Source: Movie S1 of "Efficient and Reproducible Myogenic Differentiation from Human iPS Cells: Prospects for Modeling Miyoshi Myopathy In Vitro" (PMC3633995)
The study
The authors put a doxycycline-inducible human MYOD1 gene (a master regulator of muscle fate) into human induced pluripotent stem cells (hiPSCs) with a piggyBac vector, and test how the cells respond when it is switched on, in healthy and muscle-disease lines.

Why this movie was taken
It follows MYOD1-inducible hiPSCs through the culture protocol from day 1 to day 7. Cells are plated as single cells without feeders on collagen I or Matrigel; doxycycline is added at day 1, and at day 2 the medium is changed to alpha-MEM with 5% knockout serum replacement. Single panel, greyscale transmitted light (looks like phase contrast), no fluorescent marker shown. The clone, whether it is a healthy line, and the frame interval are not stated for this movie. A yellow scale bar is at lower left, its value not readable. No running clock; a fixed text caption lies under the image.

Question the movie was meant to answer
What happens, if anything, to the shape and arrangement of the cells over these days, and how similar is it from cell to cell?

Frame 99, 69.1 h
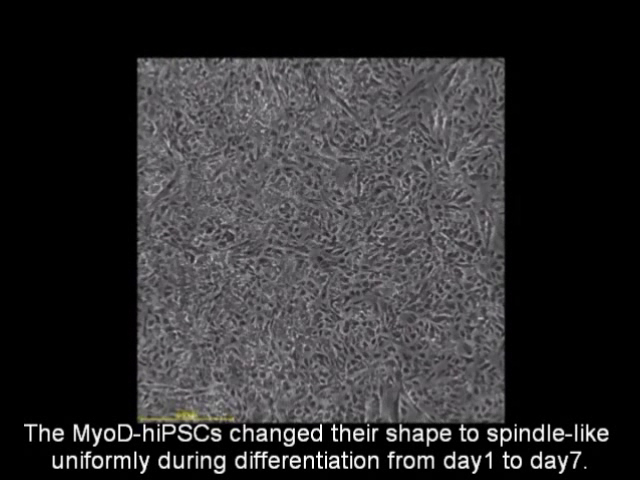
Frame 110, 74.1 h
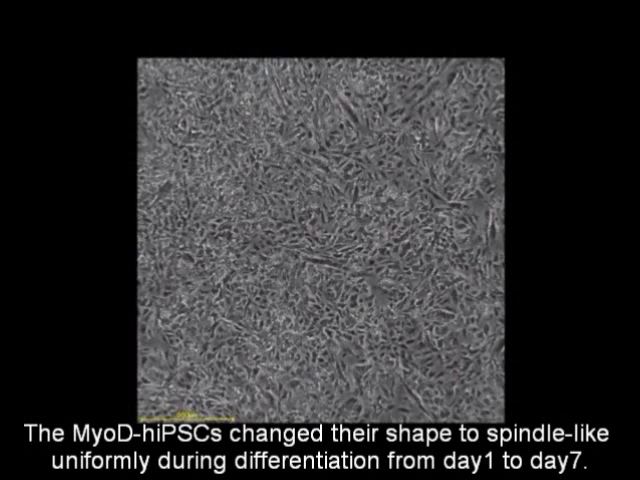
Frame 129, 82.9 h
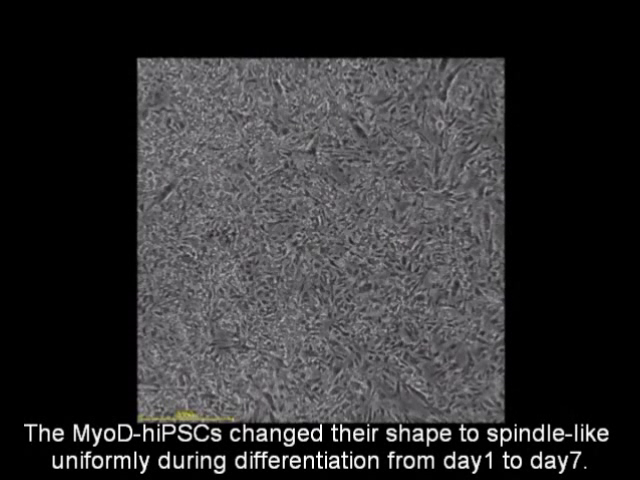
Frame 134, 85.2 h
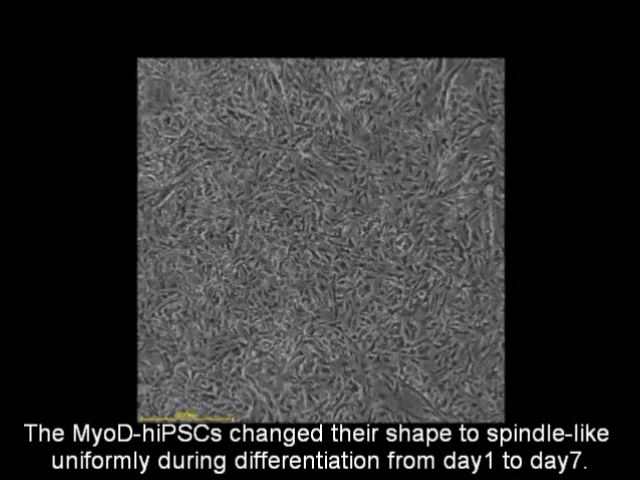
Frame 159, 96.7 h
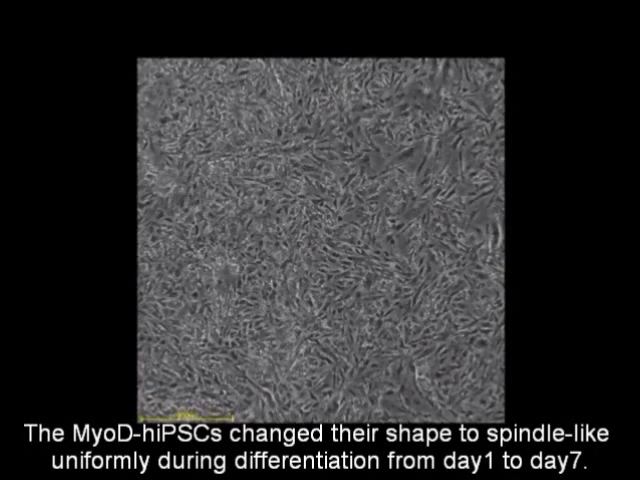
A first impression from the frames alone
The slowest-converting cell patch appears to become the pinned core of the long-lived whorl. Seen: short, dark, oval cells cluster left of centre at about 69-90 h and keep nearly the same place across the sampled frames. Short profiles are still there around 110 h. From about 118 h a bright, granular patch sits at almost the same site, elongated files curl around it, and it stays there until about 164 h. The notes describe these stages separately. Inference: one neighbourhood may have stayed poorly elongated for days, and aligned streams wrapped around it as an obstacle. Local delay in the MYOD1 response would then decide where a topological defect forms. The reverse is also possible: conflicting stream directions could keep cells there short. The granular look could be piled or rounded cells, a second layer, or poor focus on a thicker spot. Single cells were not tracked between stages.

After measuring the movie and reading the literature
Short cells did not demonstrably seed the whorl
In one sheet of stem cells turning into muscle, a lasting whorl formed close to a clump of short cells, but only half of the clump's tracked points ended at its centre, and the material that became the centre had been no shorter beforehand than at about a quarter of all places.

The claim cannot be tested where it matters most: there is one whorl in one field, no single-cell tracks, and nothing in the movie reports MYOD1. Within the movie, the tests that could be run give the slow-patch idea no clear support, but do not exclude it.

Human iPS cells with MYOD1 switched on fill the dish, lengthen into spindles and align. A clump of short dark cells is visible left of centre from about frame 84 to 142. From about frame 178 an arch of long cells curls around a granular core nearby and lasts to the end. Late on, core cells are among the shortest in the field, 1st percentile. The movie contains 168 distinct images among 317 frames, so motion was measured on distinct images only.

Are clump and core the same patch? Partly. Of 6 tracked clump points, 3 end at the core and 3 some 40 pixels away. Clump material stays on the short side throughout. The material that becomes the core, however, was near the field average at frames 116-155 (53rd and 48th percentile), and over the whole period before the arch it is no shorter than at 22-27% of sites. At the fixed core position cells were very short at frames 80-120, ordinary or longer at 120-175, then short again as the arch formed.

Does early shortness predict defects elsewhere? Among 8 persistent +1/2 sites only 1 had clearly short material beforehand, and it was a weak site close to the whorl. Early shape did not predict late order (rho 0.13, p 0.23). These nulls are weak: the early shape map repeats poorly between windows (rho 0.23-0.34), the defect-occupancy test found nothing even late, and prediction of order strengthens by frames 155-175.

The reverse account, that a defect keeps its cells short, fares no better as a rule: 7 of 8 sites are not short late. Core shortening and arch formation happen in the same time bins, so order cannot settle cause.

The modest reading is an ordinary orientation defect in an ordering sheet, with a nearby clump that may or may not matter. Stationary defects that gather cells are known in myoblast sheets (PMC10019763; PMC13594122). The source paper uses the movie for 'spindle-like, uniformly'; its opened figures show bulk or single-cell data, with a minority of low responders and unresponsive patches only after late doxycycline. The two other movies opened show different assays. Several fields with nuclear and mCherry channels are needed.

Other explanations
1. Slow patch biases the whorl's position (about 12%). For: 3 of 6 clump points reach the core; clump material is 8th percentile before the arch; double early dip at the core site. Against: core material overall only 25th-33rd percentile; 0 of the other 7 +1/2 sites adds clear support (one, (205,207), has 11th-16th, but it has the lowest occupancy, 0.15, and lies 24 px from the whorl site, so it is not independent); no special immobility. MYOD1 delay itself: untested.
2. Conflict or compression at the defect keeps cells short (about 15%). For: core reaches its shortest after the arch; published accumulation at stationary defects. Against: 7 of 8 +1/2 sites are not short late; no depth or stress measurement.
3. Local density, thickness or debris at both times (about 12%). For: granular core. Against: not separable in phase contrast.
4. Measurement limits (about 6%): ~8 px bodies, focus steps, drifted tracks. For: the clump percentile changes with radius and centre. Against: the late core is short at both radii and by eye; global shifts do not exceed 2.4 px.

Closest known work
Nearest, opened by passages: PMC10019763. In C2C12 myoblast sheets a fraction of +1/2 defects stays stationary, cells accumulate at the head and bilayers nucleate there; uneven matrix or a lattice of obstacles is discussed as pinning. Same: stationary comet-like defect in a myogenic sheet. Different: mouse myoblasts already spindle-shaped, no slow-converting patch.
PMC13594122, opened by passages: differentiating primary myoblasts; order rises and defects stabilise through matrix remodelling; +1/2 heads are compressive. Different: no hiPSC, no early shape delay.
PMC11459176, PMC8767198: abstracts only.
Left as new: only the system, a persistent whorl in a MYOD1-induced hiPSC sheet (1 whorl, 1 field). The slow-patch link was not found in five searches, and is not established here.

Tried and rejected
- Integer-step patch tracking: biased to zero; replaced by sub-pixel flow on unique frames.
- Flow on all frames: spoiled by duplicates.
- Checks gave no output; rerun as 13 and 34.
- My first reading, that clump and core are mostly different material: withdrawn after a check (3 of 6 points arrive).
- My first reading, that the defect makes its core short: lowered, since 7 of 8 +1/2 sites are not short late.
- Core as specially immobile obstacle: not found.
- Scale bar label unreadable; no micrometres given.

